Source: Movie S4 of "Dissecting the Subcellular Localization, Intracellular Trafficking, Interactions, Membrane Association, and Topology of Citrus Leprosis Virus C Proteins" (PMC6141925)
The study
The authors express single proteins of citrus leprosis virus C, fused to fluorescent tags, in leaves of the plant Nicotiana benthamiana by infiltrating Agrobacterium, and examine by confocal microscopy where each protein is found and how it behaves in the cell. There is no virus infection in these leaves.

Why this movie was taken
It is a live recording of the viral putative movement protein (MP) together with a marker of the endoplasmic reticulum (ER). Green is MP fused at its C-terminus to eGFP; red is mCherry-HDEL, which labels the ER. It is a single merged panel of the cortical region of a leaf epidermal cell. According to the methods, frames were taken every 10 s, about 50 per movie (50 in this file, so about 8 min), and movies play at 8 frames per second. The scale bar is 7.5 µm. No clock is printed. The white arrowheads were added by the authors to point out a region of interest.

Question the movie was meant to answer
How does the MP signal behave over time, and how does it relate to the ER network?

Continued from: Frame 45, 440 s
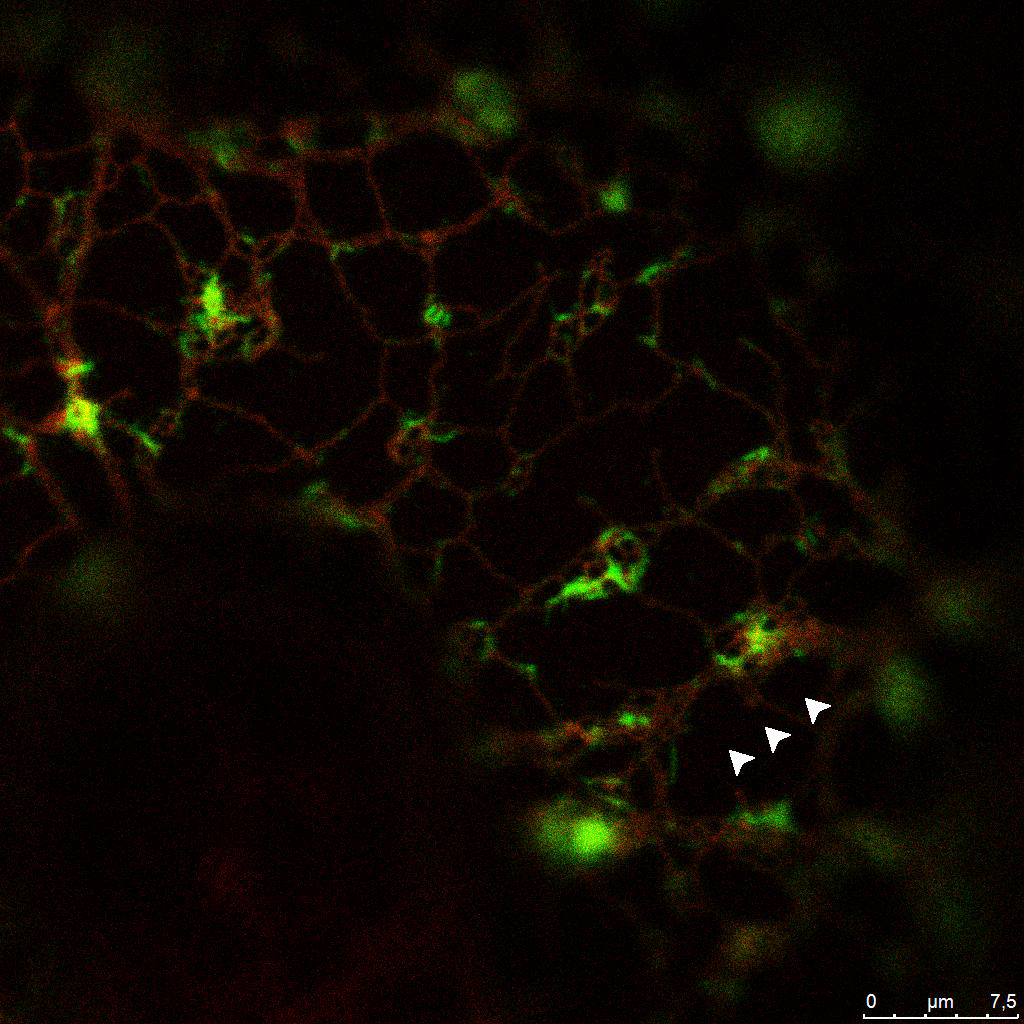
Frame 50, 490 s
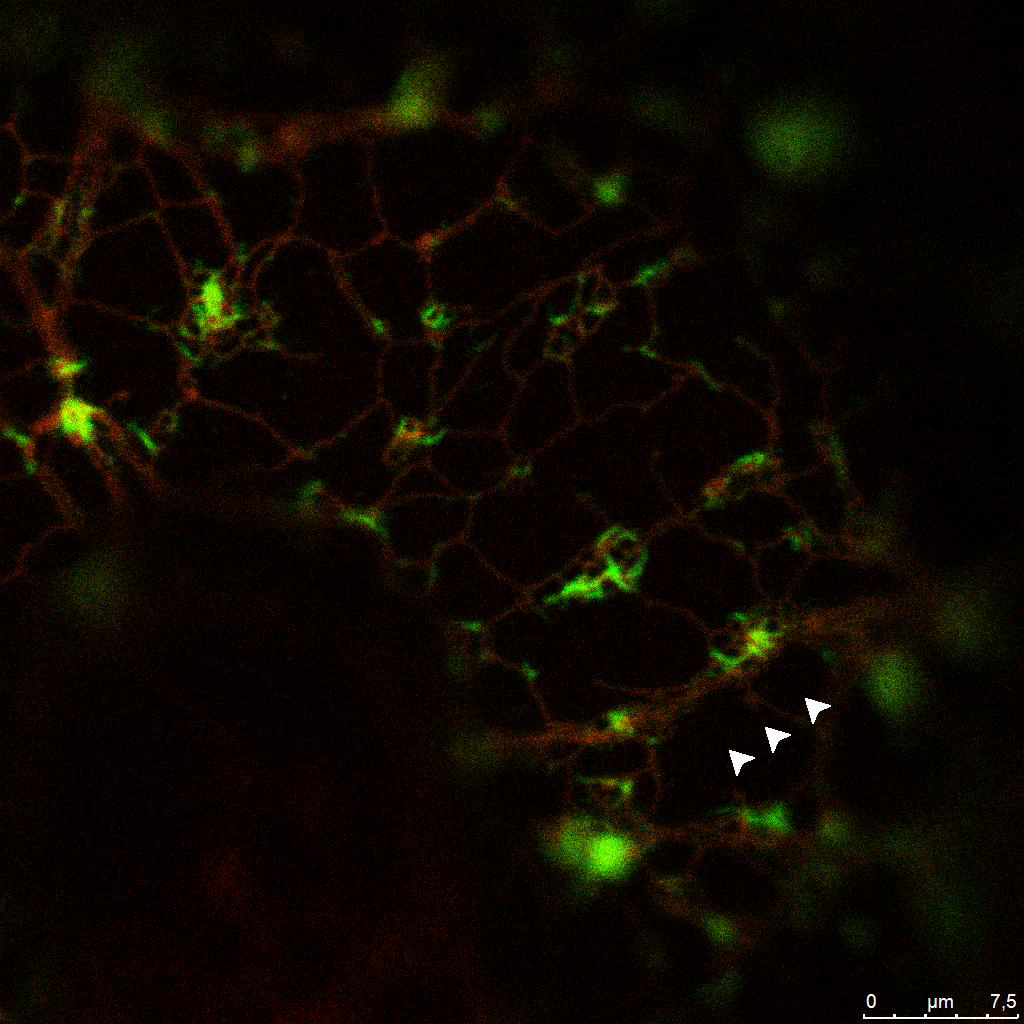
The cell bundles ER along the arrowed strand again and still leaves its MP parked. HDEL thickens from the column top past the ring cluster to the mesh edge by 460–470 s, then draws into narrower, straighter tracts. The column-top MP clump moves forward about 1 µm by 470 s but falls back by 480 s, so its advance at 440 s was not a departure. A brief pull on tethered MP would explain this.

In the upper mesh, an MP spot travels about 4 µm along a thin tubule, fastest at 460–470 s, and slows near a junction. The tubule persists, adding to the evidence that MP can move along existing ER. A blurred MP body also moves about 3.5 µm along the thickened border strand.

The large MP body creeps about 1 µm, while the hub, the dense-patch core and the central bar's site hold to the end, although the bar is now a striped, nearly ring-shaped group about 1.3 µm across. MP thus forms both long-lived and mobile ER-associated pools; actin–myosin driving and anchoring remain inferred.

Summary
The cortical ER of this epidermal cell stays a connected mesh while its tubules bundle, stretch and reopen. MP occupies uneven pools along it. Some keep their places from 0 to 490 s: the dense patch's core shifts by only about 1.3 µm, and the central bar by less than 1 µm, although its single line becomes a striped, ring-like group. Others travel. A compact MP- and HDEL-rich body moved inward, reversed and settled between 30 and 100 s, then stayed parked to the end. Along the arrowed strand, MP ran to the column by 170 s, back toward the mesh edge by 190 s, and out again as a slow, ER-laden body at 230–270 s. That body split by 310 s; the part left on a ring cluster stretched at 360 s, then recoiled by 390 s. Another MP patch condensed with its ER into a hub by 330 s and then held. ER also bundled without carrying parked MP at 400–420 s and 460–470 s. Speeds up to about 0.5 µm/s are below the 1–1.5 µm/s reported for growing plant ER tubules [PMC5216105] and fit actin–myosin transport, with stationary pools probably anchored; neither motor nor anchor was imaged.

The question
The movie answers partly. It clearly shows that MP is dynamic and ER-associated: pools persist, travel, reverse, merge and split, mostly along HDEL-labelled strands. In the central mesh, about 80–88% of the brightest MP lies on the brightest 18% of the HDEL signal throughout. The sequence at 150–190 s best shows MP moving along an ER strand that remains; 230–270 s shows MP and ER probably moving together. The dense patch at 0, 50, 170, 270 and 490 s shows a stationary pool. Overlap is incomplete, with MP often beside HDEL, as in the swellings at 50–60 s. The movie cannot say whether MP lies in ER membrane or on attached bodies; the MP of the related virus CiLV-C2 is an integral membrane protein with both ends in the cytosol [PMC7922530], which would place it around, not in, the HDEL-filled lumen. HDEL brightness jumps at 10 s and 210–220 s are detection changes, and some overlap in the very brightest bodies could be crosstalk. Ten-second intervals and focus changes leave some identities uncertain, and no transfer between cells is shown.

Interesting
First, the dense MP patch sits on tiny ER rings and keeps its core for 490 s while neighbouring ER flows, and the central bar keeps its site while its MP rearranges into stripes. These may mark ER–plasma membrane contacts or plasmodesmata: in other N. benthamiana leaves this MP coincided with 92% of stained plasmodesmata [PMC7859179]. Persistence is clear; identity is a guess. Co-imaging VAP27, SYT1 or PDLP markers would test this, and FRAP would show whether MP exchanges there.

Second, HDEL-rich swellings at 50–60 s carry little MP, which only caps one end. MP may be excluded from some ER domains. I am moderately sure of the separation, since it persists across frames, although the labels partly overlap once the lower swelling meets an MP patch. Simultaneous two-channel imaging, with an ER-membrane marker and tag-swapped MP, would test it.

Third, short blind-ended tubules recur at nearly the same places beside the dense patch and in the upper mesh, from 50 to 490 s. Fixed tips could be anchored ER, or tubules continuing out of focus; in tobacco, blocking myosin XI-K and XI-1 leaves more persistent blind-ended tubules [PMC5216105]. I am fairly sure they recur, unsure why. Rapid z-stacks and latrunculin treatment would distinguish these and test actin's role in MP motion.

